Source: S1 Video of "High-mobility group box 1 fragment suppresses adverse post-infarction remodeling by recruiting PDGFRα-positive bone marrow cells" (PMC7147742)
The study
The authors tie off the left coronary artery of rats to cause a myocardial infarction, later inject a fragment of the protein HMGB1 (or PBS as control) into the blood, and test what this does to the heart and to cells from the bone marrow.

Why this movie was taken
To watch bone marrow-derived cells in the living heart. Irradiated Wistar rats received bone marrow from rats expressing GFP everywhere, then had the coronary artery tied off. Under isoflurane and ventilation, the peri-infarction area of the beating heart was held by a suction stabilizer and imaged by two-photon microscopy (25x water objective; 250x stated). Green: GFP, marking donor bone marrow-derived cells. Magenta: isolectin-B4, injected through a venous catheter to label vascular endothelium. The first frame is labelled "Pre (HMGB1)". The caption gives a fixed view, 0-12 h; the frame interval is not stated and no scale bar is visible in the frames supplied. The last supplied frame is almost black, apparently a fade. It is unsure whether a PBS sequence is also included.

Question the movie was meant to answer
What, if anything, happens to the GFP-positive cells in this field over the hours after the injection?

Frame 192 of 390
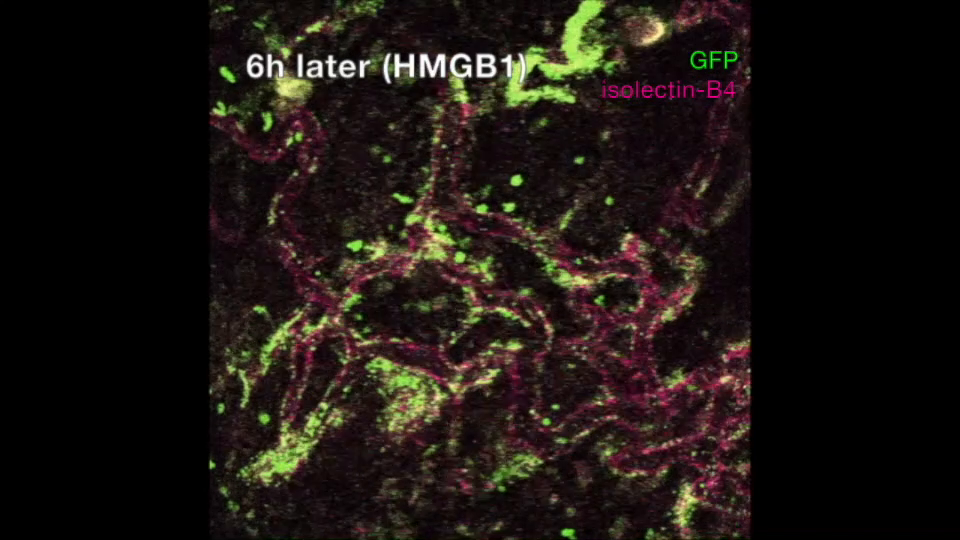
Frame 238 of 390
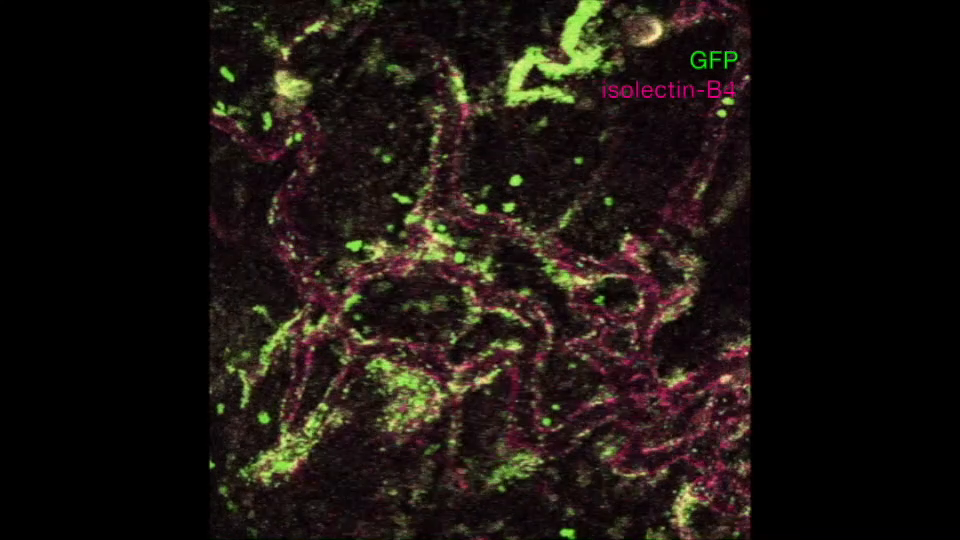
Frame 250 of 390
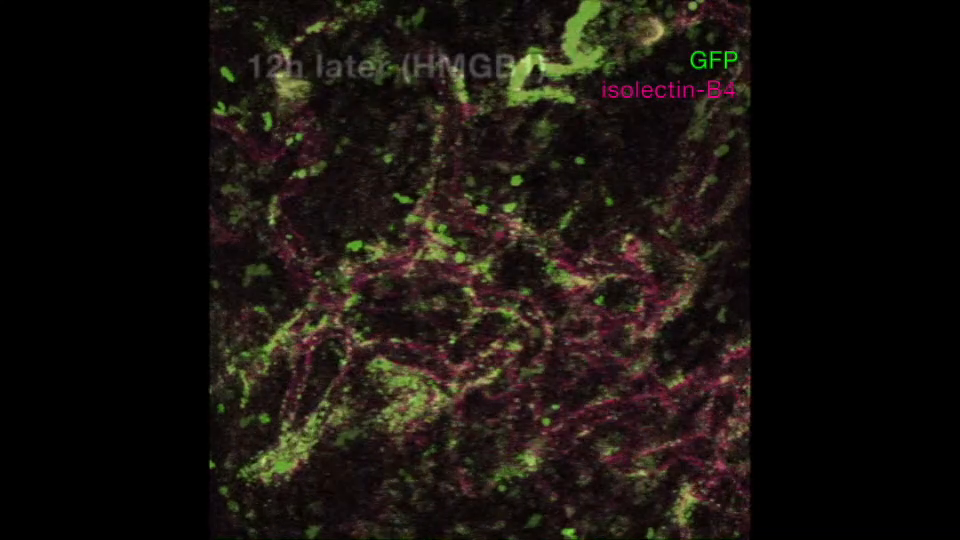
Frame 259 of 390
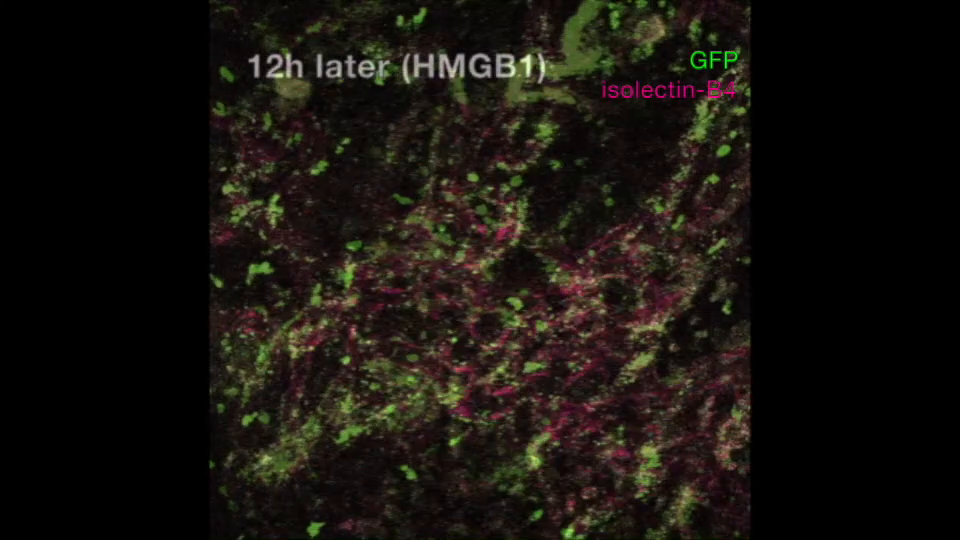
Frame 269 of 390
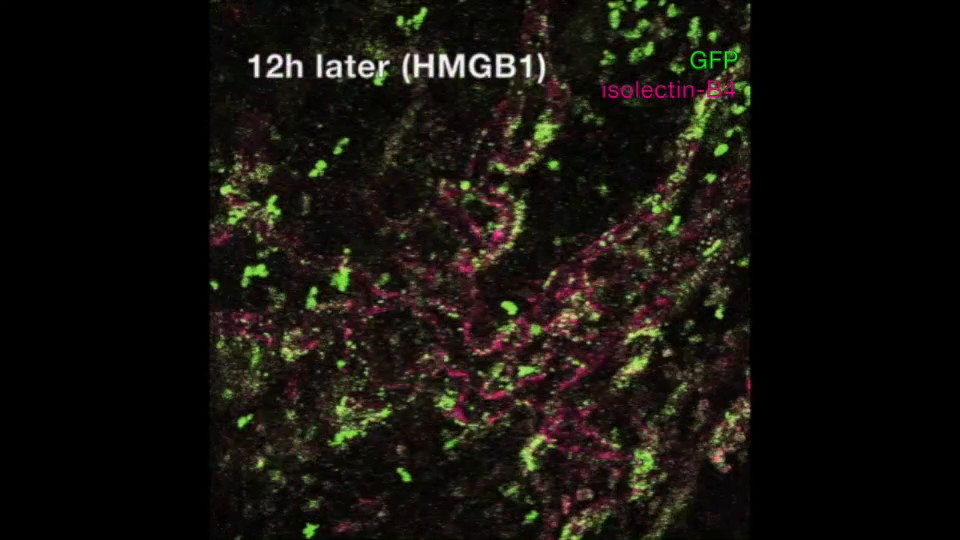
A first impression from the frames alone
Donor cells advance in pulses at 6 h but are rocked back and forth at 12 h. Seen (from the full-rate notes): at 6 h a rod-shaped and a round donor cell move stepwise along a capillary path with small halts or slips. At 12 h a round cell on the hooked vessel and a pair in a side branch swing by one to three cell widths each beat and return to the same place, while the labelled walls barely move. Inference: some segments at 12 h have pulsing pressure but almost no net flow, as would happen behind a narrowed or plugged outlet. Donor leukocytes may then be kept in the border zone partly by mechanical trapping rather than adhesion, so counting them as 'homed' would mix two states. Different segments are compared, so a change over time is not shown.

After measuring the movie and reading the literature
Some heart vessels slosh cells without moving them
In one living, injured rat heart, five cells in three small channels were rocked back and forth at about the heartbeat and got nowhere during the few seconds filmed; two of the five were already doing so before treatment, so this is a local state and not shown to be a change by 12 hours.

The first reader said that donor cells advance in pulses at 6 h and are rocked in place at 12 h. Both movements are in the pixels. The order in time is not shown, and the cause cannot be tested here: there is no tracer, depth series, ECG, control movie or repeat view of one segment.

At 6 h a rod-shaped GFP cell travels past the bright patch and down the next branch: large steps, then a halt or small slip, with a second cell ahead behaving alike. Walls barely move. This is pulsed capillary flow, known since the 1970s.

At 12 h one round cell on the hooked vessel swings about 25 pixels, between two and three cell widths, and returns to the same spot in 12 of 12 beats. Walls and a neighbouring tissue cell move 5-7 pixels; 21 pixels remain after subtracting local motion. In a side branch with isolectin walls two cells slide up and back each beat. Their gap is not constant, 8 to 23 pixels, so a rigid column is not shown there.

A simple test asks whether a lumen's pattern returns one beat later. It does in the two rocking segments (0.67, 0.64), not in five other 12 h lumens (0.20 or less), and partly in the lumen below the hook, 0.36.

The same test found what the first reader missed. Before HMGB1, two cells at lower right already rock in unison: correlation 0.97 and a gap constant to one pixel in the 22 images where both are scorable, at a heartbeat-like period distinct from the slower field sway. In all, 3 of 19 hand-picked lumens rock: 1 of 5 before treatment, 0 of 6 at 6 h, 2 of 8 at 12 h. These numbers cannot show a trend, three weak spots at 6 h were not followed up, and the 12 h field may not be the 6 h field.

The best reading is oscillating flow with almost no net transport over about three seconds in these three segments. Evidence against is modest: the hook cell's position correlates with field motion, extra cells appear above it in about four images, and recurrence decays over beats. Balanced pressures, a narrowed outlet, suction-ring compression, or, for the weakly labelled baseline channel, a lymphatic are all open. No plug is seen. That trapping inflates 'homed' counts is a fair warning resting on five cells.

The paper does not discuss flow, and its PBS movie was withdrawn. The nearest work, from the same group, reports capillaries blocked by static leukocytes. This is a modest new case of a known kind.

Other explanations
1) Whole-tissue motion: about 5% as full cause at 12 h. Walls and a tissue cell move 5-7 px while the hook cell moves 21 px relative to them. Weaker at baseline: neighbouring walls 2-3.6 px against 11 px, none measured at the cell itself. The hook cell's correlation with field motion is for it.
2) A new cell each beat (stroboscopic illusion): about 7%. Against: 12 of 12 returns to one spot, usually no cell further along at that moment, constant baseline gap. For: about four images with an extra cell above, and the varying side-branch gap.
3) Focal plane sweeping past cells at different depths: about 8%. Against: continuous positions, steady size and brightness. No z data.
4) Lymph channel or epicardial fluid: about 40% for the baseline pair, whose channel has little isolectin signal; unlikely for the side branch, with isolectin walls on both sides.
5) Tethered cell swinging on the wall: possible for the single hook cell; unlikely for the baseline pair.
6) Effect of HMGB1 or time: not supported; 1 segment rocks before injection and there is no control.
7) Suction-ring compression: about 30% as contributor; untested.

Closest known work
Nearest: PMC6207786 (opened in passages): same group, rat stabiliser, 15 frames/s, leukocyte velocity, capillaries blocked by adherent leukocytes after ischaemia-reperfusion. Same: platform, labelled leukocytes, disturbed capillary flow. Differs: its accumulated cells are described as static; no beat-locked to-and-fro motion in the passages read. Its videos were not viewed. Left as new: 5 unattached-looking cells in 3 segments shuttled each beat without net progress, one segment before treatment.
PMC9773169 (opened in passages): phasic capillary flow, fastest in systole; makes the 6 h half ordinary. No match for retrograde, oscillation or back-and-forth.
PMC7010807 (passages): phasic coronary flow and motion within motion; no rocking cells in those passages.
PMC6803816 (opened): no match for oscillation or backward flow.
PMC11367956 (passages): neutrophil and red cell velocities in a suction window; no oscillation described.
PMC13186908 (opened): no relevant match.
From memory, unchecked: systolic retrograde intramyocardial flow and pendular flow in blocked or collateral microvessels are established concepts.

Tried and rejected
Loops or repeated clips as source of the periodicity: none. Tissue sway as sole source: insufficient. A first recurrence map failed from a masking error. The corrected map marks the baseline pair and both 12 h segments but also labels and static objects with residual motion, so it only suggests candidates; at 6 h it shows three spots at 0.36-0.40 that were not followed up, so 'none at 6 h' is provisional, as are other 12 h spots at 0.45-0.51. Lag-1 recurrence of 0.32-0.33 in two 6 h lumens fits slow passage but was not resolved. Speckle tracking of fast lumens is not possible at this image rate, so net flow in the comparison lumens is inferred from lack of recurrence. Fine-particle density did not separate rocking from flowing lumens. An earlier draft called the side-branch gap fixed; a check contradicts that and it is withdrawn. The change from 6 h to 12 h is rejected as shown.

